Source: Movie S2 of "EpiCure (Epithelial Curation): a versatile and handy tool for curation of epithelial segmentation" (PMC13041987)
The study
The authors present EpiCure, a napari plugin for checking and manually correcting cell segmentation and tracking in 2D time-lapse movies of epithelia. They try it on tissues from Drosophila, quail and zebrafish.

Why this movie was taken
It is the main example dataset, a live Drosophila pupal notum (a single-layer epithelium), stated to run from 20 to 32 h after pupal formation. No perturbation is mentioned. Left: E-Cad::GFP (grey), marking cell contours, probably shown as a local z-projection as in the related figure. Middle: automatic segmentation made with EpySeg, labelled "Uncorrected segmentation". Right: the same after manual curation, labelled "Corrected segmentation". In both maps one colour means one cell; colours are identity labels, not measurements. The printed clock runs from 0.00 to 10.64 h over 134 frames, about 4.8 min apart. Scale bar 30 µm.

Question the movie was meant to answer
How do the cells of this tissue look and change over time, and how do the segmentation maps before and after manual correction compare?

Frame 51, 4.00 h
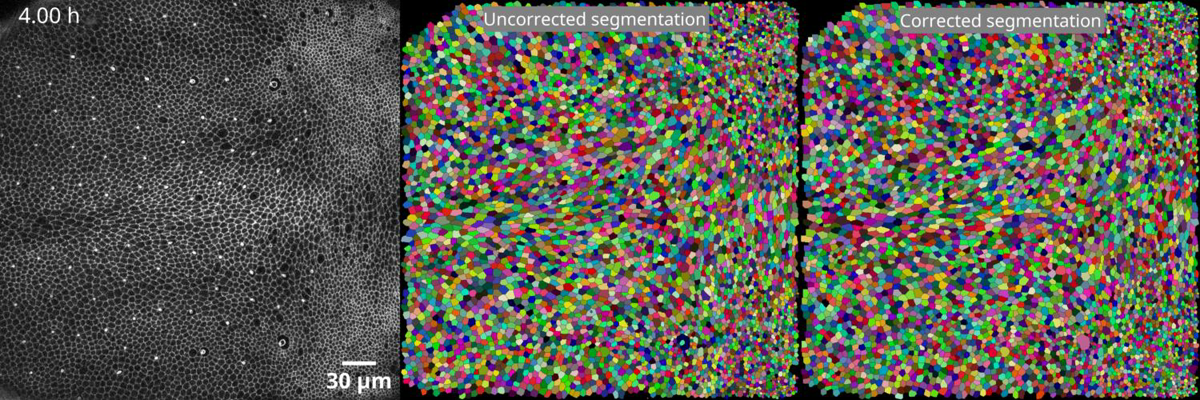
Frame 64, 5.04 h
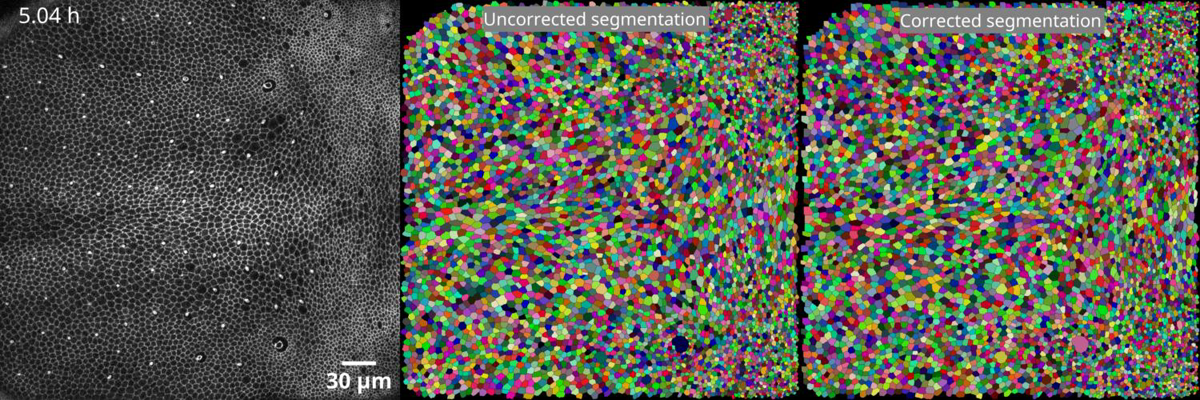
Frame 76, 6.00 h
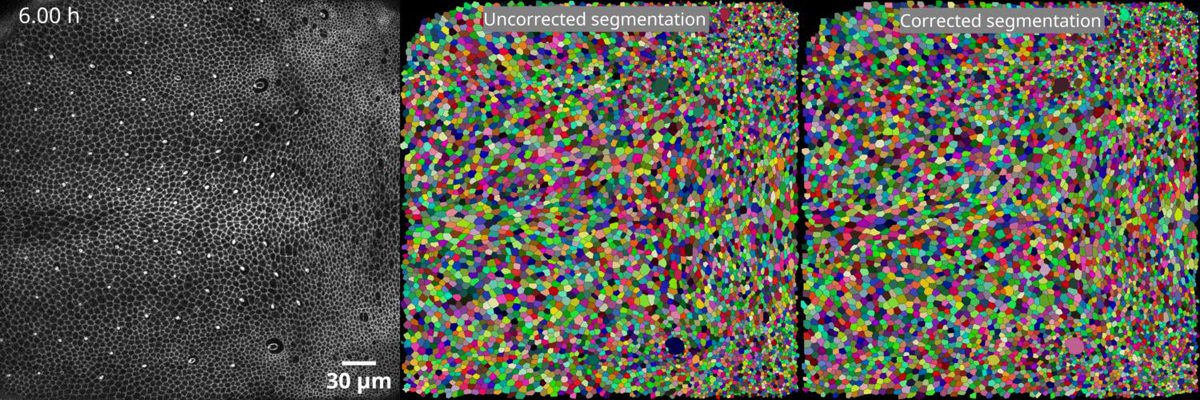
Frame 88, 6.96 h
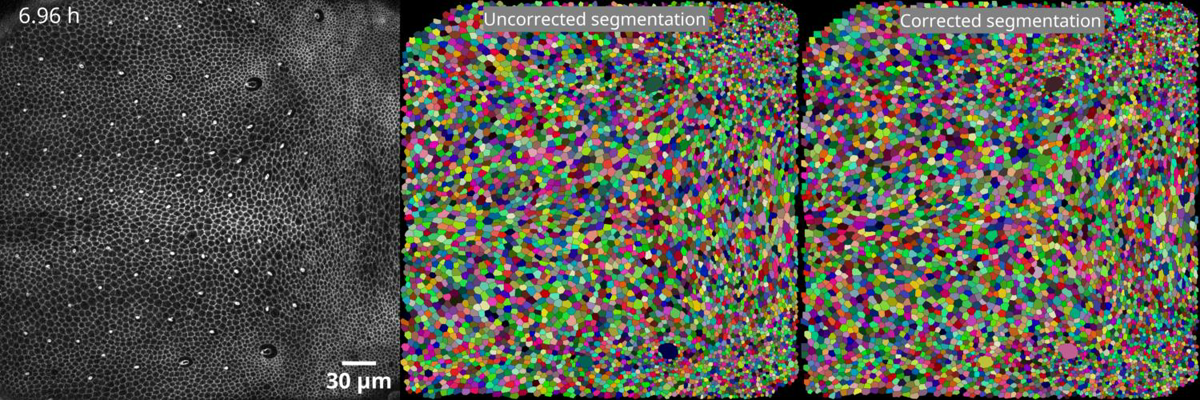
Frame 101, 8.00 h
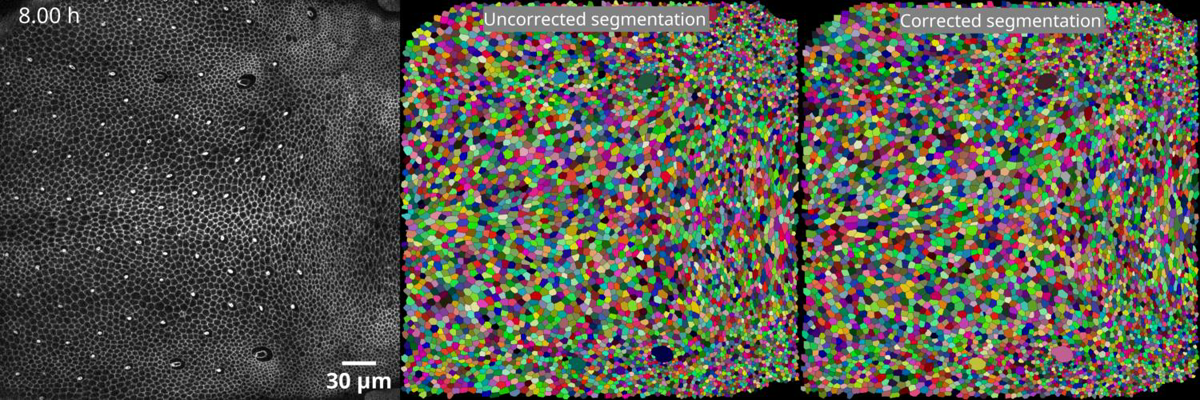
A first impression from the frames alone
A short stretch of midline lags the anterior flow, so the tissue stretches in front of it and shortens behind it. Macrochaetes, lateral tissue and anterior midline cells advance about 5-10 µm per hour by the notes, but this stretch moves only about 2-4 µm. Cells behind it advance toward it and extrusions are frequent there. Uniform drift cannot give opposite strain signs on either side of one place. A local anchor to the apical matrix, a stiffer domain, or a balance of pulls from both ends could each do it; these are guesses. The background mentions no such zone.

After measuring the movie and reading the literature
Slow patch between stretching and shrinking fly tissue
In one developing fly, a patch of tissue on the midline of the back drifts forward more slowly than the tissue ahead of it and behind it, and it lies where lengthening tissue meets a shrinking zone in which many cells are being expelled; whether the expulsion causes the slow patch is untested.

What cannot be said comes first. This is one animal, seen as a flat projection and unperturbed; Movie S3 is the same animal. No test of cause was possible except a simple model, which went against extrusion as the sole driver.

The reader's observation is real. From 4 to 10.6 h the midline level with the posterior macrochaetes moves forward at about 2-2.5 µm/h, against 6.3-7.5 ahead and 4-7 behind, and is slower than both in 15 of 16 separate time blocks. The tissue ahead lengthens in 7 of 7 followed patches and that behind shortens in 4 of 4. Drift cannot do this.

It is less local than described. All 26 rows across the tissue have a speed minimum; it is simply deepest in the four midline rows. The midline trails its flanks at this level consistently only until 8 h, and at 4-6 h the far-anterior midline trails too. The minimum stays near one place in the field for ten hours; late on it shifts relative to the cells.

My reading is a boundary: tissue that shrinks behind meets tissue that extends ahead. Many of the shrinking cells are marked for extrusion in Movie S3, 30-52% of area in four midline patches, and over the slow zone and just behind it 28% of area leaves as extruding cells while 31% is lost. But patch by patch the match holds in only 3 of 5. The two that shorten most lose about 45% with 8-19% extruded, leaving room for cell shrinkage or tilt into the scutum-scutellum groove. At 3.6-4.8 h shrinkage occurs with no measured extrusion, and the sink model yields about 7-19% of the speed differences. Extrusion may be cause, consequence or both.

Ahead, cells become less elongated along the axis in which the tissue lengthens, at 4 of 4 points; laterally elongation rises at 10 of 10. That weakens a simple anchor, without excluding it, since these cells began elongated and may be relaxing.

I opened all five figures, the supplement and Movie S3. The paper maps extrusions (Fig 4B) but I found no flow or strain. Guirao et al. mapped strain over this tissue, and the Hbs/Rst paper mapped midline compaction tied to cell loss. What remains is a local detail in one animal, possibly visible in maps I could not view.

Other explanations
(a) Posterior contraction or crowding, with extrusion as a response. For: shrinkage at 3.6-4.8 h without measured extrusion; the sink model is too weak; literature ties midline compaction to death. Against: no tension measured. 35% as main cause.
(b) Tilt or folding at the scutum-scutellum groove exaggerates shortening in the projection. For: x 325-350 patches lose about 45% of area with 8-19% extruded. Against: does not explain x 250-300 (area -18%, extruded 28%). Contributes behind: 60%; main cause of the whole pattern: 15%. Untested, no 3D.
(c) Local anchor to apical matrix, or stiffer domain. For: position narrow and steady at 11 of 11 times. Against: cells ahead lose AP elongation (4 of 4 points); minimum shifts relative to cells late; lateral rows also have a minimum. A viscous tissue could rearrange under a pull, so this is weakened, not excluded. 10%.
(d) Drift or stage motion. Changes absolute speeds, cannot reverse strain sign. 2%.
(e) PIV or segmentation error. Grey and colour maps agree. 3%.
Extrusion as main cause (best_explanation) and (a)-(c) overlap and need not sum to 100%.

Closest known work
Nearest: PMC4811803 (Guirao 2015), opened by passages: maps of dilation, convergence-extension, rearrangement, shape change and delamination across the same tissue, 14-28 hAPF, averaged over animals; reports convergence-extension in posterior medial regions and delaminations as mostly isotropic. I could not view its maps; they may already contain this pattern.
PMC12992536 (Hbs/Rst, iScience 2026), opened by passages: PIV convergence maps, 18-30 hAPF, with a midline compression zone tied to cell elimination and hbs RNAi weakening it. Same coupling; the passages stress flow toward the midline, not speed along it.
PMC13687027, opened by passages: caspase signal and death-prone midline and posterior bands; no flow found.
PMC10323232 (DeXtrusion), opened by passages: extrusion histograms along both axes.
PMC13047442 (grooveless), opened, search words gave no match; groove context from its abstract only.
Left as new, at most: locating an AP speed minimum at the front of the extrusion-rich midline zone, with an area budget, in one animal.

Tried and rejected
Uniform drift: rejected (opposite strains). Extrusion alone as driver of the flow: rejected in its simplest form. General rule that extrusion predicts shrinkage: fails off the midline. Lag confined to the midline: rejected, 26 of 26 rows have a minimum. Minimum fixed to a set of cells: undecided before 12 h, disfavoured later. "Cells ahead end ML-long": withdrawn, two measures disagree; the colour-map segmentation is somewhat fragmented. First version's claim that extrusion explains the area behind the patch was narrowed: true for 3 of 5 patches only.

